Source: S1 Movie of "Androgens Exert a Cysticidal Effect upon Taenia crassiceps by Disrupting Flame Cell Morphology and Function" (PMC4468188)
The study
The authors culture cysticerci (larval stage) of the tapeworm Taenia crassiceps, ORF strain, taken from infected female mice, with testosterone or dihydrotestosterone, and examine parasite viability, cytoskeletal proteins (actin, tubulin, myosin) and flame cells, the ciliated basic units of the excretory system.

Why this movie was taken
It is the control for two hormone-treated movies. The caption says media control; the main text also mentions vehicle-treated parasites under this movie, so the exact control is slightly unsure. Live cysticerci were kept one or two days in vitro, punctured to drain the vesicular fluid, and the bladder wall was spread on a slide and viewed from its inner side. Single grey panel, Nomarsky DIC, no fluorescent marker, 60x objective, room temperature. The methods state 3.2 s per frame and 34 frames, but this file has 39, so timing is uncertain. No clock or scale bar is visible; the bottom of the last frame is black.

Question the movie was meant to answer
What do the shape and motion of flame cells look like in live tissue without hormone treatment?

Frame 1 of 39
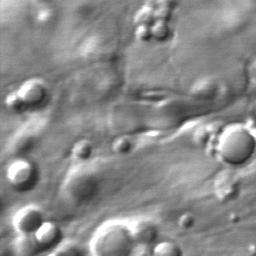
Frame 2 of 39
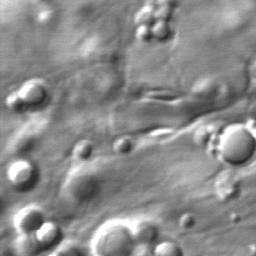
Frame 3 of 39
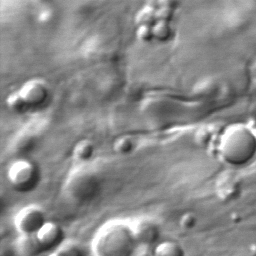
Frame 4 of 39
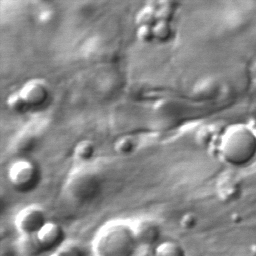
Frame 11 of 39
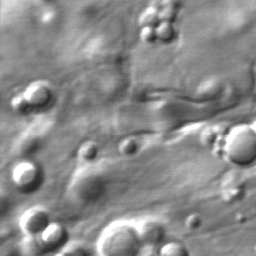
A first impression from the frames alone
The rhythm of an untreated flame changes smoothly through the recording. Frames: nearly the same tuft form (hollow front part way along, short spindle behind it) returns about every 3.6 frames early, every 3 in the middle and every 2.3 to 2.5 late. Forms like this appear near frames 4, 8, 11, 15, 18, 21, 24, 27, 29, 32, 34, 36 and 39, so the gaps go from mixed 4s and 3s to mixed 2s and 3s. The change looks gradual, without pauses or missed beats. Established: ciliary beat frequency depends on temperature, ATP, calcium and load. Inference: if frames are even and the bends run toward the duct, the cilia sped up by roughly half. A wave in the opposite direction would be slowing, and lengthening frame intervals could mimic either. A control that is not steady matters, because hormone movies compared with it would need the same time after mounting.

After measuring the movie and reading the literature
An untreated flame cell's beat rhythm drifts
In the one untreated flame cell filmed, the beating tuft advances by a steadily larger fraction of a cycle from one frame to the next, probably because its rhythm really changes, but sampling is too slow to tell whether it sped up by half, sped up slightly or slowed down.

A flame cell drives fluid into the excretory duct with a tuft of cilia that beat as one. The first reader saw the tuft of an untreated cell return to the same shape at ever shorter frame intervals. This is confirmed, in the one untreated cell available. With tissue drift removed, the tuft advances by 0.28 of a cycle per frame at the start, 0.33 in the middle and 0.42 at the end. Both margins and the interior, measured separately, give the same curve, 0.27 to 0.42. Tracking of unwrapped phase had given lower late values in two analyses; spectra that need no unwrapping do not.

The tests that would settle the meaning cannot be run: there are no timestamps, no fast recording and no second untreated flame. The main rival is that frames were taken further and further apart. The background carries a faint stripe whose phase, if it marks time, shows an interval stable to about 0.1%, where a 50% lengthening would have swept it through some 25 cycles. But whether the stripe counts time or scan lines could not be decided: the test gave 0.031 +/- 0.032 cycle, fitting both. I therefore put a real change of beat at about 75%.

Size and direction are untested. Only the fraction of a cycle between frames is seen. The same 0.14-cycle change could be a rise of half, a rise of about 11%, or, with the wave reversed, a slowing of about 20%. Nearly flat phase across scan rows argues against many beats per scan, no more. The usual base-to-tip wave favours speeding up; that is inference. The cause is also untested. Tissue drift accelerates too, but two rising trends prove little.

Drift this large was seen in none of four treated flames in the other two movies. Those moved by at most 0.03 cycle per frame over 300 frames, and flames within one movie differed: 0.437 to 0.405 beside a steady 0.477. Acquisition differed between movies, so rates cannot be compared.

The paper gives no beat rate or time course in the passages read, and none of its six figures shows timing. It describes reduced motion in one place and increased beating in another. The nearest paper, on T. solium with the same preparation, describes beating without a rate. Beat-rate change after sampling is known in human cilia, and the need for fast sampling is established. This is a new case of a known kind; its use is as a caution that one unsteady, undersampled control cannot support a comparison of beating speed.

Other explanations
(1) Frame interval lengthens (about 15%): would raise the phase step smoothly; the stripe clock argues against it, but the line-lock test was inconclusive. (2) Tissue drift or focus change creates a false trend (about 3%): drift also accelerates, 0.6 to 1.8 px/frame, Spearman 0.86 with phase step, which goes against a clean reading, but the residual motion after registration is small against a 45-px wavelength, and wavelength is unchanged. (3) Phase-unwrapping error creates the trend (about 2%): excluded for the trend by spectra in 3 of 3 regions; in S2 it does produce false step changes of 0.07-0.08 in 4 of 14 windows for the bottom flame, against at most 0.007 in 14 of 14 S3 windows. (4) Within the best explanation: small change in a faster, undersampled beat, or a slowing seen as a reversed wave; neither can be excluded.

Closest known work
Nearest: PMC3055865 (passages opened), Taenia solium flame cells, live DIC with the same preparation and the same 3.2 s/frame, 34-frame wording; continuous beating described and an influence of calcium suggested, no rate or drift in the passages read. PMC8305583 (passages opened): human nasal cilia beat frequency rises with time after sampling, over hours to days; different cell and time scale. PMC9178357 (passages opened): sampling should be 3-4 times the beat frequency; mouse airway and ependyma. Left as new: a measured within-recording phase-step drift in one cestode flame. Searches in checks showed no report of it.

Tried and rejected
Stripe clock in S2 and S3: no coherent frame-to-frame peak. Line-lock test of the S1 stripe: inconclusive. Absolute beat frequency from scan-line slant: geometry of the tilted flame leaves an ambiguity of about one cycle per scan, and the early-late slant difference was larger than predicted, so only a loose bound is kept. Direction of the apparent wave in S2 and S3: measured, but base and tip of the S2 flames could not be identified with confidence, so it was not used to settle aliasing. Right-hand S2 flame: phase tracking failed, spectrum kept. Comparing S1 with S2/S3 in beats per second: intervals unknown and acquisition differs.

